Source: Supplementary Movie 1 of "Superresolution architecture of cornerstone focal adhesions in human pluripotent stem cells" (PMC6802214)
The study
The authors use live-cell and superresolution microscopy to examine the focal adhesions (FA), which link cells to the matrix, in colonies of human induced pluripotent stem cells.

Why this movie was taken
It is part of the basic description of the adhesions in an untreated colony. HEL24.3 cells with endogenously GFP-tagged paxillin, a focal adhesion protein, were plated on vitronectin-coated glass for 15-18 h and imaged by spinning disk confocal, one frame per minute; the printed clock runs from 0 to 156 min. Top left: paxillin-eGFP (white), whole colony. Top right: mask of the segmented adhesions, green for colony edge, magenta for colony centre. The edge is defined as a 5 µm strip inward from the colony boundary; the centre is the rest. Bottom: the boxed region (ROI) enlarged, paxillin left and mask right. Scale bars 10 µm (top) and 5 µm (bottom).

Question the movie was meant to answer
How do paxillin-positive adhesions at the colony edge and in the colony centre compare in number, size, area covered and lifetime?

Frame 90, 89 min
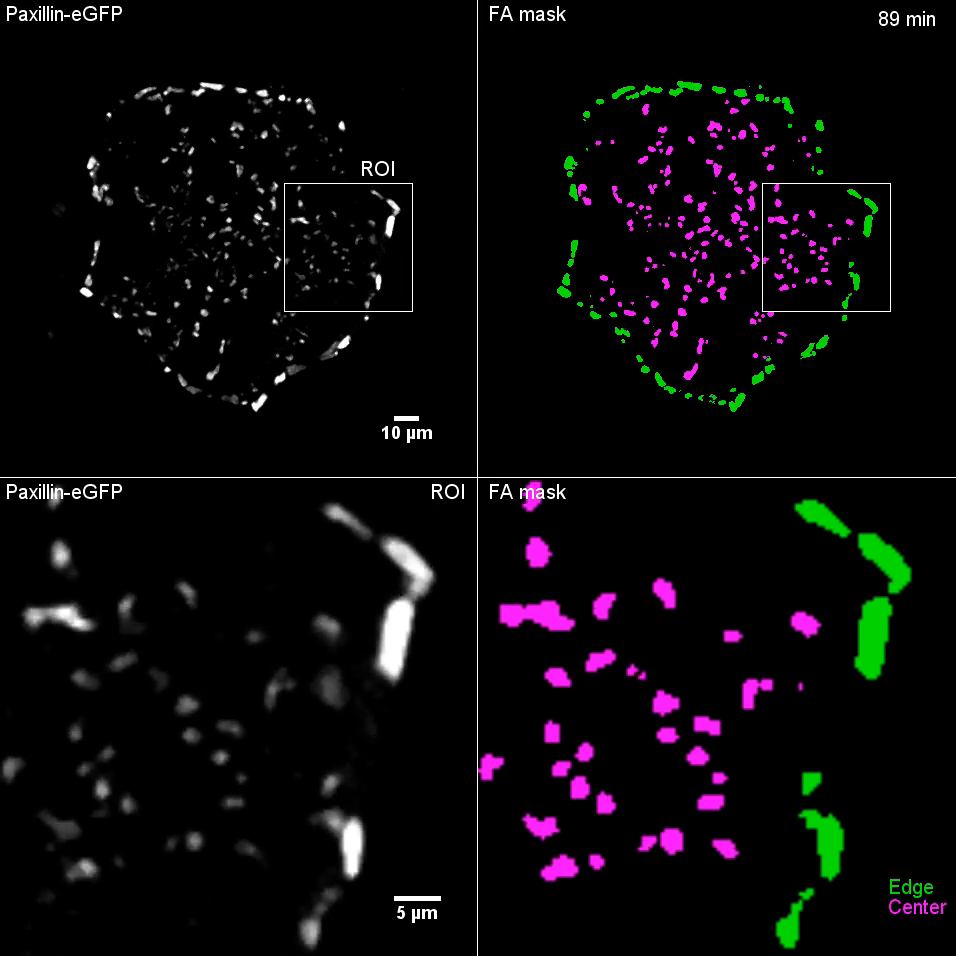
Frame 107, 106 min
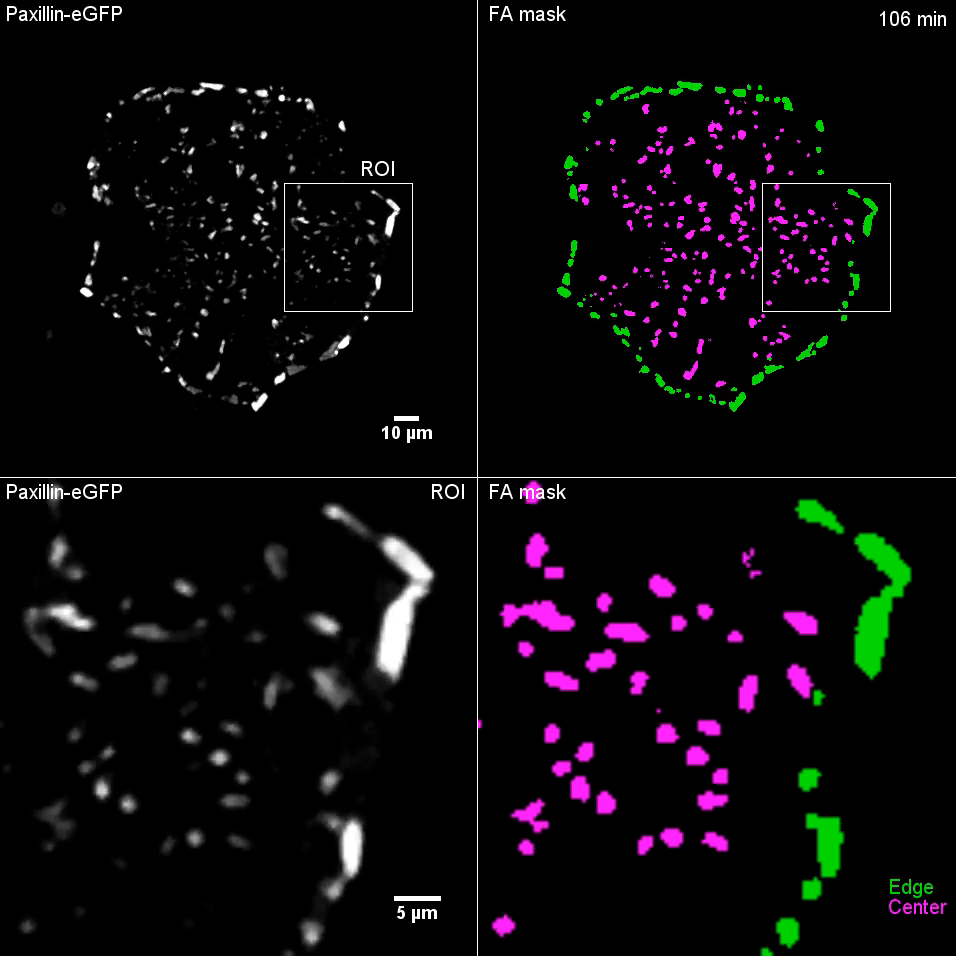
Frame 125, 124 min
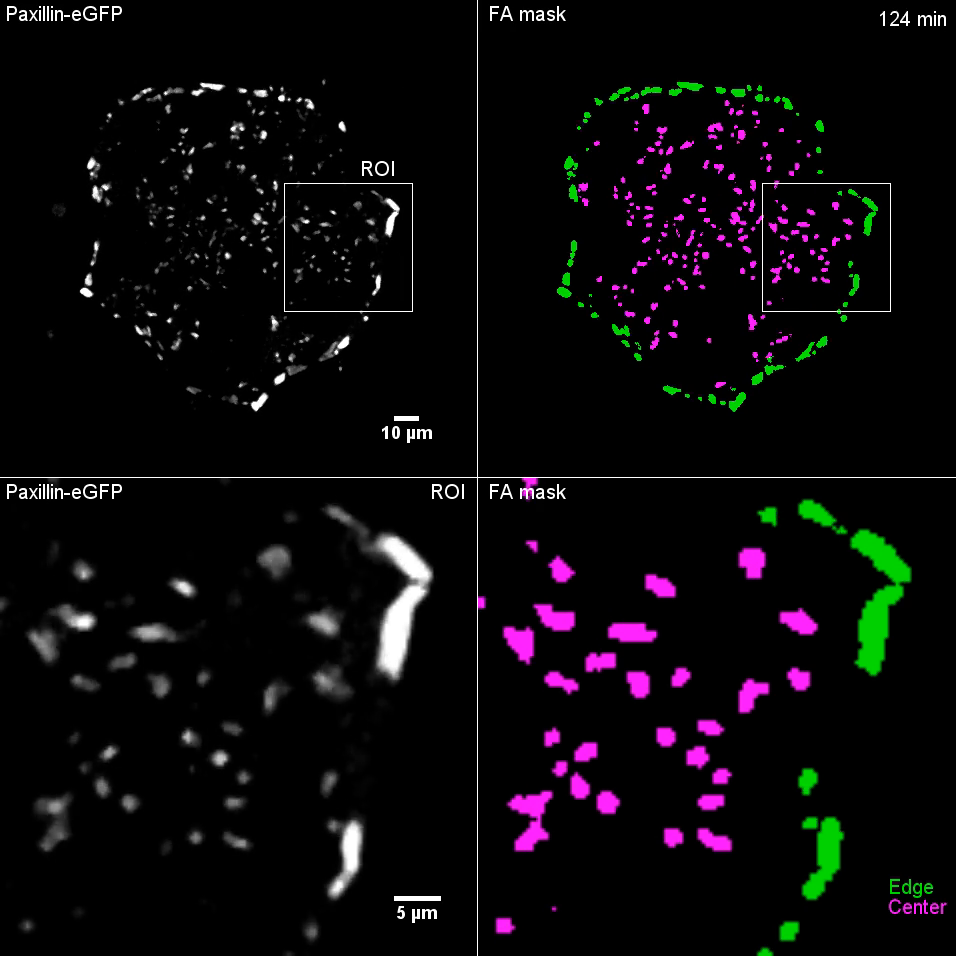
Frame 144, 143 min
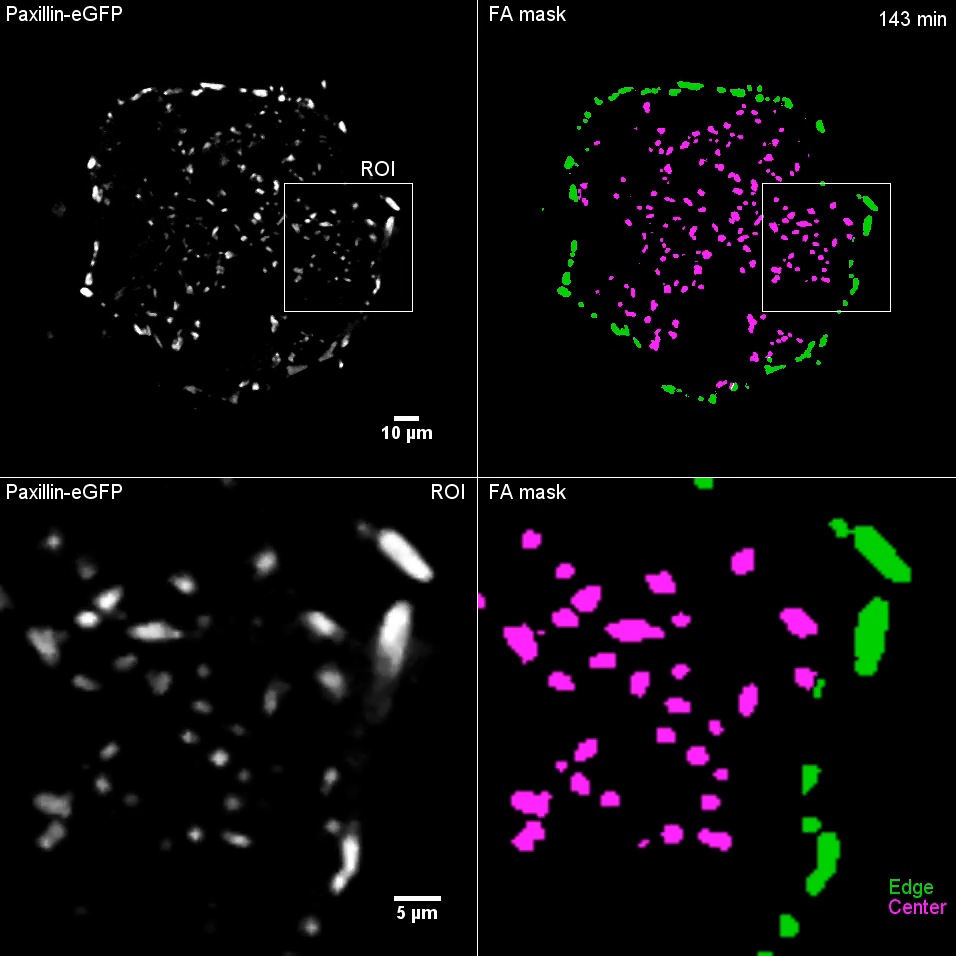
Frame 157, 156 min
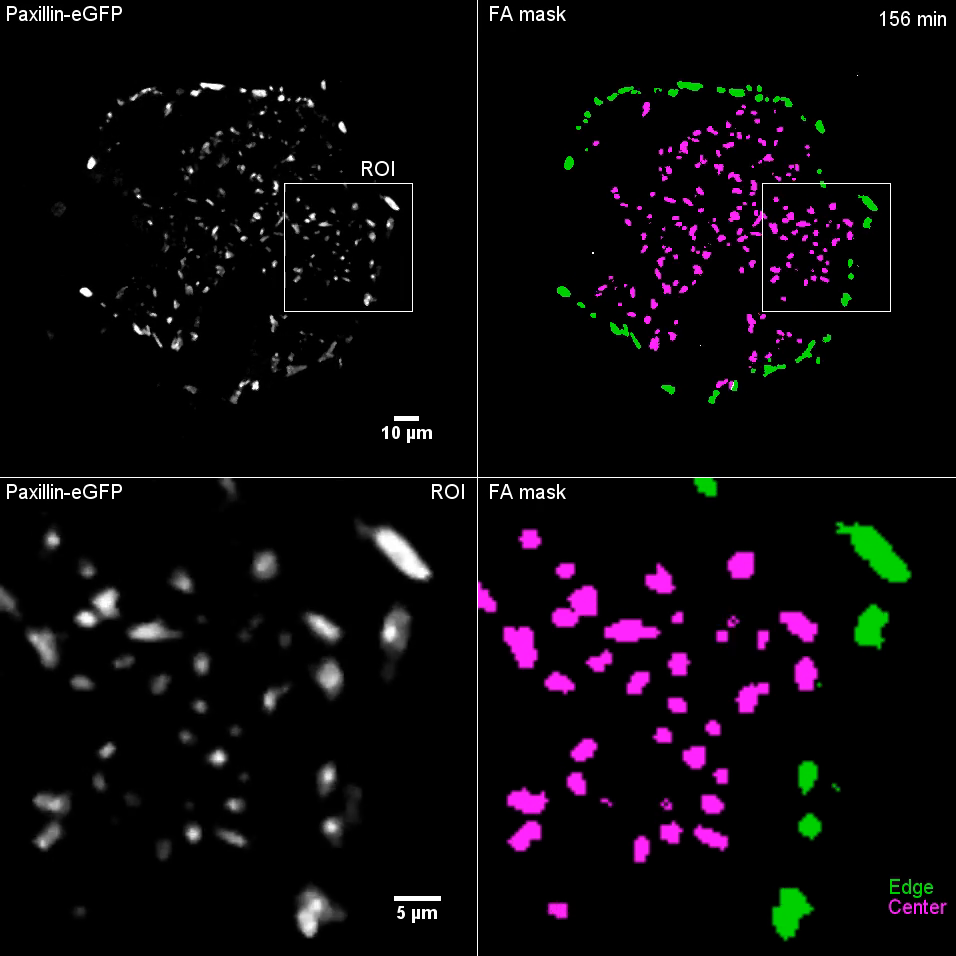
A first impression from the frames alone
Rim anchors steady for over two hours fail together within one to three frames along about 50 µm of edge. Seen: the lowest ROI plaque holds its place from the start and lengthens from about 110 min. It dims at 141-143 min and is absent by 144 min, while the largest plaque drops to a short remnant and another plaque farther along the border goes too. Known: biochemical turnover of single focal adhesions usually takes many minutes and is not synchronised between neighbours. Inference: the shared timing fits a mechanical or whole-cell event, such as release of a shared actin bundle, edge-cell retraction or mitotic rounding, better than independent turnover. Uniform edge-versus-centre lifetimes would hide this plateau-then-collapse behaviour.

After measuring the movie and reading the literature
Stem-cell colony anchors let go in blocks
In one human stem-cell colony, four groups of neighbouring edge anchors, after holding for one to two hours, each vanished within about three minutes, but what made them let go together was not imaged.

The first question is what could not be tested. Actin, membrane, DNA and force were not imaged, there is one colony, and the paper's other movie has no time axis. The joint loss is seen; its cause is inferred.

Human pluripotent colonies are ringed by large 'cornerstone' adhesions, joined by contractile actin bundles and described as remarkably stable. On the right of this colony, four neighbouring rim plaques spanning 53.6 µm collapse between frames 142 and 145 (clock 141-144 min). Three vanish and the largest leaves a remnant, while the plaque touching it is unchanged. Registration shows no drift, and only 1 of 25 adhesions 6-25 µm behind the arc is lost. Display clipping hides some earlier weakening.

Three other stretches do the same: left (frames 150-153), bottom (133-135) and lower left (119-121). Together they hold 12 of 15 collapsing rim objects; losses cluster among neighbours (p=0.0003, or 0.002 without a fragment). The test is post hoc.

For the right arc I favour release of one edge segment as a unit. The spared interior argues against rounding of a whole cell, and the fall is faster than paxillin loss after drug relaxation in HeLa cells (tau about 16 min). A faint paxillin streak below the largest plaque reaches 12.9 just before loss, against a maximum of 5.6 over frames 1-140. In fibroblasts, paxillin gathers at strained stress fibres, which sometimes break.

Several measurements go against widening this. The left and lower-left arcs show no streak, and the bottom one rises only as its plaques fail. Brightening behind the lost rim appears only on the right, in 2 of 3 adhesions. The bottom and left interiors thin before their rims go. In the same frames as the right event, a roughly cell-sized patch on the upper left loses rim and interior adhesions, which fits whole-cell detachment or mitotic rounding or a trigger shared by the colony. Interior loss is then at the top of its usual range. All arcs fail after frame 118, so light damage is open.

The paper does not report or plot joint loss in the material examined: Fig. 1 overlays stop at 100 min and lifetimes are cut at 105 min; Supplementary Information and the movie descriptions say nothing of it. The earlier actin-fence paper could not be opened. What remains is a real, clearly counted event in one colony, of a known general kind. Fast imaging of paxillin with actin, membrane and DNA, across colonies and light doses, would decide.

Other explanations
1. Whole-cell detachment or mitotic rounding, about 25%. For: at f142-145 the upper-left loses interior and rim adhesions together in a roughly cell-sized patch; bottom interior coverage falls from 50 to 20 per mille at frames 105-110 in the sampled series, before its rim goes; the left interior thins before its arc and 2 of 3 adhesions at 2-6 µm are lost with it. Rounding is known to disassemble adhesions and retract margins. Against, right arc only: interior kept.
2. A colony-wide trigger (light damage, a contraction or a disturbance), about 15%. For: all four arcs fail after frame 118; losses at f142-145 occur on two opposite sides; interior loss fraction is 0.08-0.09 there against a mean of 0.039, at its 95th percentile of 0.090. Against: top rim and right interior are stable, and the other arcs fail at different times.
3. Independent turnover coinciding by chance, about 3%: permutation p=0.0003-0.002.
4. Focus, drift, splice or scaling artefact, about 2%: checks. Clipping can sharpen the fall but not create it.

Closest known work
NEAREST OPENED: PMC3749209, fibroblast stress fibres that recruit paxillin at strain sites and can break catastrophically with permanent retraction of the ends. Same: sudden bundle failure, paxillin on a strained fibre. Left as new: several neighbouring rim plaques of a pluripotent colony lost together, with a touching plaque spared; whether a fibre broke here is unknown.
PMC6802214 (source, opened): same plaques, fence links, stability; no block-wise loss.
PMC3767655 (opened): adhesion loss after ROCK inhibition, paxillin tau about 16 min; drug-induced and slower.
PMC9106588 (opened): adhesion disassembly and margin retraction at mitotic entry; whole cells, not colony rims; could explain some sites here.
The 2017 actin-fence paper (source reference 19; authors from memory, Närvä et al.) was not available: the id I tried is not in the open collection. A prior report there is not excluded.
PMC11118565 (not opened, abstract): zyxin-driven stress-fibre repair.

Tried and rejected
Focus, drift, splice and bleaching as cause: rejected. Chance coincidence: permutation. Streak as a general precursor: rejected; it exceeds its earlier range before loss only below the largest plaque. Brightening behind the rim as general load transfer: rejected; only the right arc shows it. A strictly local right-side event at f142-145: rejected; the upper-left also loses adhesions. Arc ends acting as barriers: dropped; end plaques stay but nothing tests a barrier. Lengthening of the lowest plaque as precursor: set aside as a probable merge. The order in which right-arc plaques fail is unsafe because of clipping. Detector check: it also finds earlier single losses (frames 87 and 109), so it is not blind early. Centre adhesions vanish too (26 of 70), at dispersed frames.

